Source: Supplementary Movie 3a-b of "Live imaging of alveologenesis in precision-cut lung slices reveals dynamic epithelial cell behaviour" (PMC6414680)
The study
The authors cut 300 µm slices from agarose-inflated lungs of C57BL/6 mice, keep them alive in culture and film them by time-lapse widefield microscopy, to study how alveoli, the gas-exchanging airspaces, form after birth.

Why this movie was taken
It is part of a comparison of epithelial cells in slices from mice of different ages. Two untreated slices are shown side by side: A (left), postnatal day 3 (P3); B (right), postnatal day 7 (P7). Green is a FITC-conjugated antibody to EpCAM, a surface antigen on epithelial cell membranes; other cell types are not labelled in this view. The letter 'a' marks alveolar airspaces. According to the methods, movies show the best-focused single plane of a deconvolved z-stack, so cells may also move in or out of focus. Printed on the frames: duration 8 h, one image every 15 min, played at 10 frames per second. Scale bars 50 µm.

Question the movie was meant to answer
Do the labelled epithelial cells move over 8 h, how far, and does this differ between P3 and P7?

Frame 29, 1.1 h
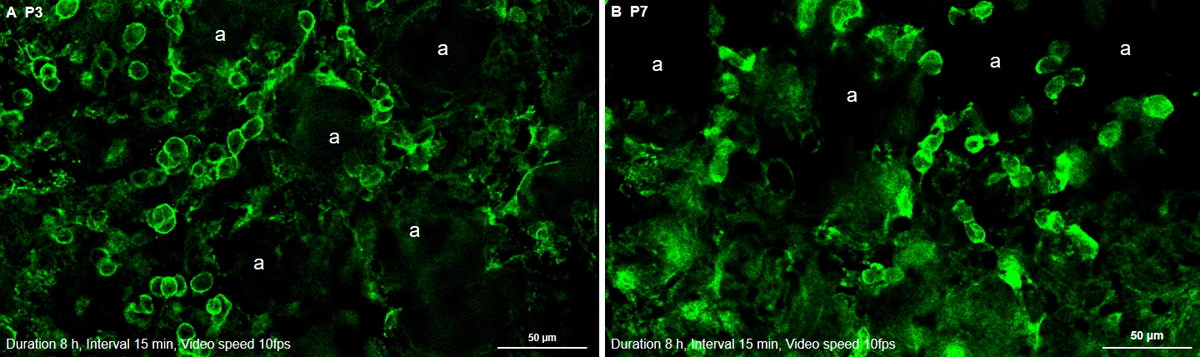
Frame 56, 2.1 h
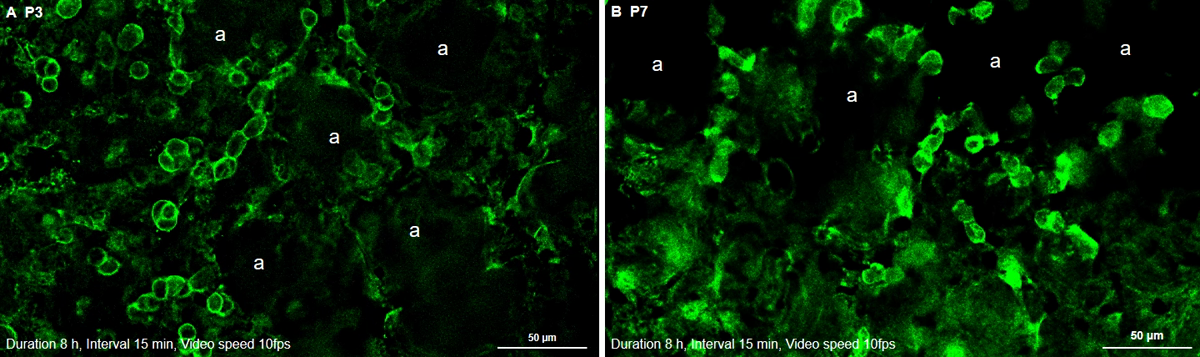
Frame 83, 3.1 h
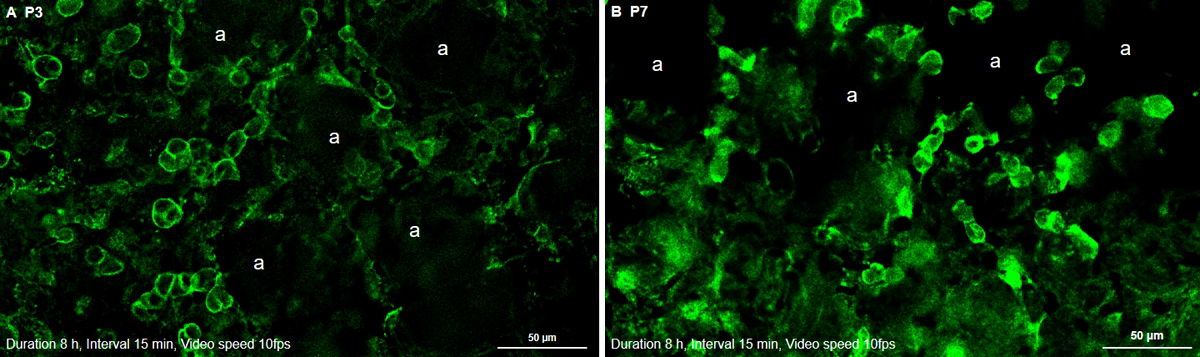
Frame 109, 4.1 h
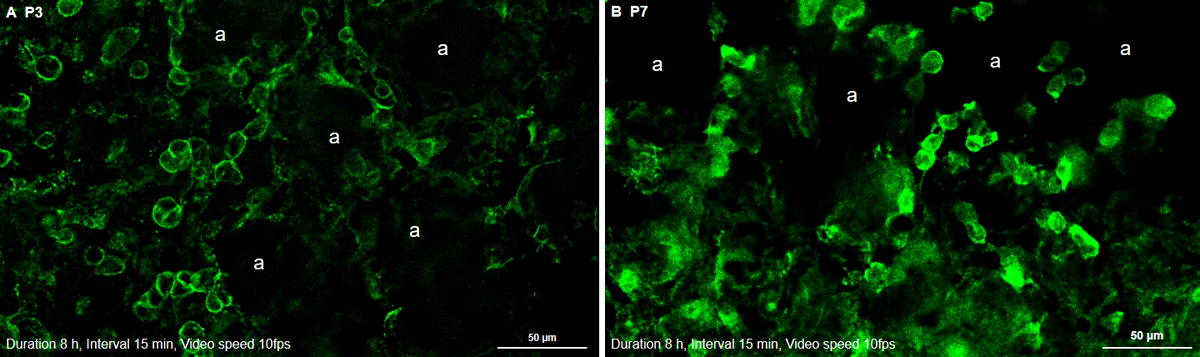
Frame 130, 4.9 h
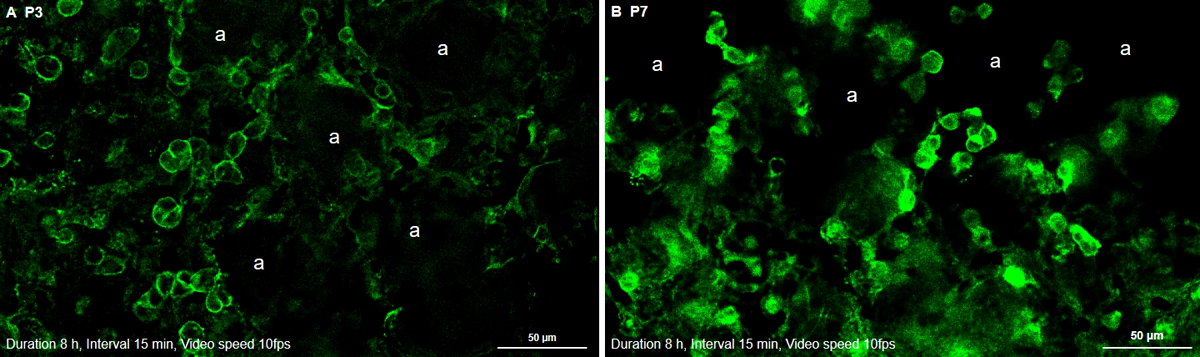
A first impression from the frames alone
A compact epithelial cluster turns as a unit inside an almost fixed round outline. Seen: the internal partition turns clockwise by roughly 35 degrees (my earlier measurement) while the outline stays round and its neighbours barely turn. Established knowledge: adhering epithelial clusters can rotate spontaneously in other systems. Inference: collective rotation in the native alveolar wall would be a form of motion that centre tracking misses, so displacement statistics could understate motility.

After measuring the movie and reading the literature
A small lung cell cluster turns in place
In one newborn mouse lung slice, one ball of at least three epithelial cells turns clockwise by roughly 40 to 50 degrees in about two and a half hours while staying nearly in place, a behaviour a reviewer had already seen in this movie and the authors had confirmed but not studied.

One compact ball of EpCAM-labelled cells in the P3 slice turns; that is 1 cluster in 1 slice. The deciding test, nuclei followed in 3D, cannot be run on this single-plane movie, so circulation of the cells and an active cause remain inferred.

The clock needs correcting first. The file plays the P3 panel to frame 98 and only then the P7 panel, so P3 frames 1-98 are its whole 8 h and the later stillness is a frozen image. The reader's interval, frames 40-99, is about 3 to 8 h.

The cluster behaves in two ways. For roughly 3.5 h it is remodelled in depth: a left-hand cell fades, another emerges at upper right, and a textured cap crosses the section. From 5.5 to 8 h three cells meeting at a Y-shaped junction remain recognisable and the pattern swings clockwise. Hand-seeded cell centroids turn 63, 70 and 37 degrees; seed-free image matching gives 48 degrees and polar correlation 34 to 44 depending on lag. Elsewhere in the panel the median apparent rotation is 3 degrees, field drift is below half a micrometre, and a synthetic turn is recovered. The reader's 35 degrees is about right.

Several measurements limit this. Between 3.5 and 5.5 h the methods disagree. The cells turn unequally and one compartment shrinks, so the cluster is not rigid and some movement through the plane continues. "Turns as a unit" should read "turns broadly together".

The inference about statistics needs trimming. Members moved about 4 µm net while the cluster centre moved 1.5 µm. The authors describe tracking individual cells, so turning would tend to be counted as migration, not missed, unless a ball was tracked as one object.

Repetition is not established. A second round cluster in the same panel shows a turning inner wall by eye, and one control P3 doublet tilts. A scan of other panels found no convincing rotator, but it also missed this cluster's clearest turn, so it says little. P3 versus P7 and the drug treatments are untested.

The finding is already in the paper's record. The article passages and Figs 2 and 3 do not report it, but the Peer Review File does: a reviewer points to sphere-like structures that start to rotate in video 3A, and the authors answer that they had noticed such groups and not investigated them. Rotational collective migration is also known in cultured epithelial clusters. What remains new is one measured rate, the corrected timing and the separation of an in-plane turn from earlier movement in depth.

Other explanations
(1) Cells passing through the optical section, or tilt, without circulation: about 15% as the whole account of phase 2, but the likely account of much of phase 1. For: cells and texture caps appear and disappear, areas change. Against: one three-cell junction turns through consecutive images.

(2) Neighbour rearrangement or local shape change without turning as a unit: about 10%. For: unequal angles, third cell nearly still in images 14-22. Against: common direction of all three later.

(3) Slice drift or passive shear: under 3% as a field-wide cause (drift 0.4 µm or less, median rotation elsewhere 3 degrees). A local pull by the strand attached at upper right is untested.

(4) Splicing or display artefact: under 2%; repeated frames change only the timing.

(5) Rounding or dying cells: not tested here. The authors report live/dead staining showing viable slices after imaging.

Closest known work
Nearest: PMC6414680 (source, opened with its Peer Review File): the same panel and behaviour are named. Left as new: only a rate for one cluster, the corrected timing, and the point about tracking.

PMC12714399 (passages opened): rotational collective migration of epithelial clusters and cysts in 3D culture, linked to acinar form; same kind of motion, different tissue, in vitro.

PMC11949025 (passages opened): 3D live imaging of mouse lung slices with epithelial clustering and ballooning; the passages returned do not describe rotation.

PMC7658195 (opened by keyword): epithelial migration in lung slices; no rotation passage found.

PMC9943890 and PMC4686989 (abstracts only): rotation of T84 colonies; model of coherent rotation under confinement.

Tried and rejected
Circle fitting locked onto inner membranes (radius 11 px) in many images, so polar angles before image 22 were not used. Automatic outlines fragmented in later dim images. A line fit to the partition jumped between membranes and was discarded, leaving the second cluster unmeasured. The scan for other rotators gave mostly false hits (sliding edges, focus changes, ragged septa) and missed this cluster over images 22-32, so it gives neither prevalence nor absence. Seed jitter gave almost no variance because seeds flood the same basins; it does not measure error in cell identity.

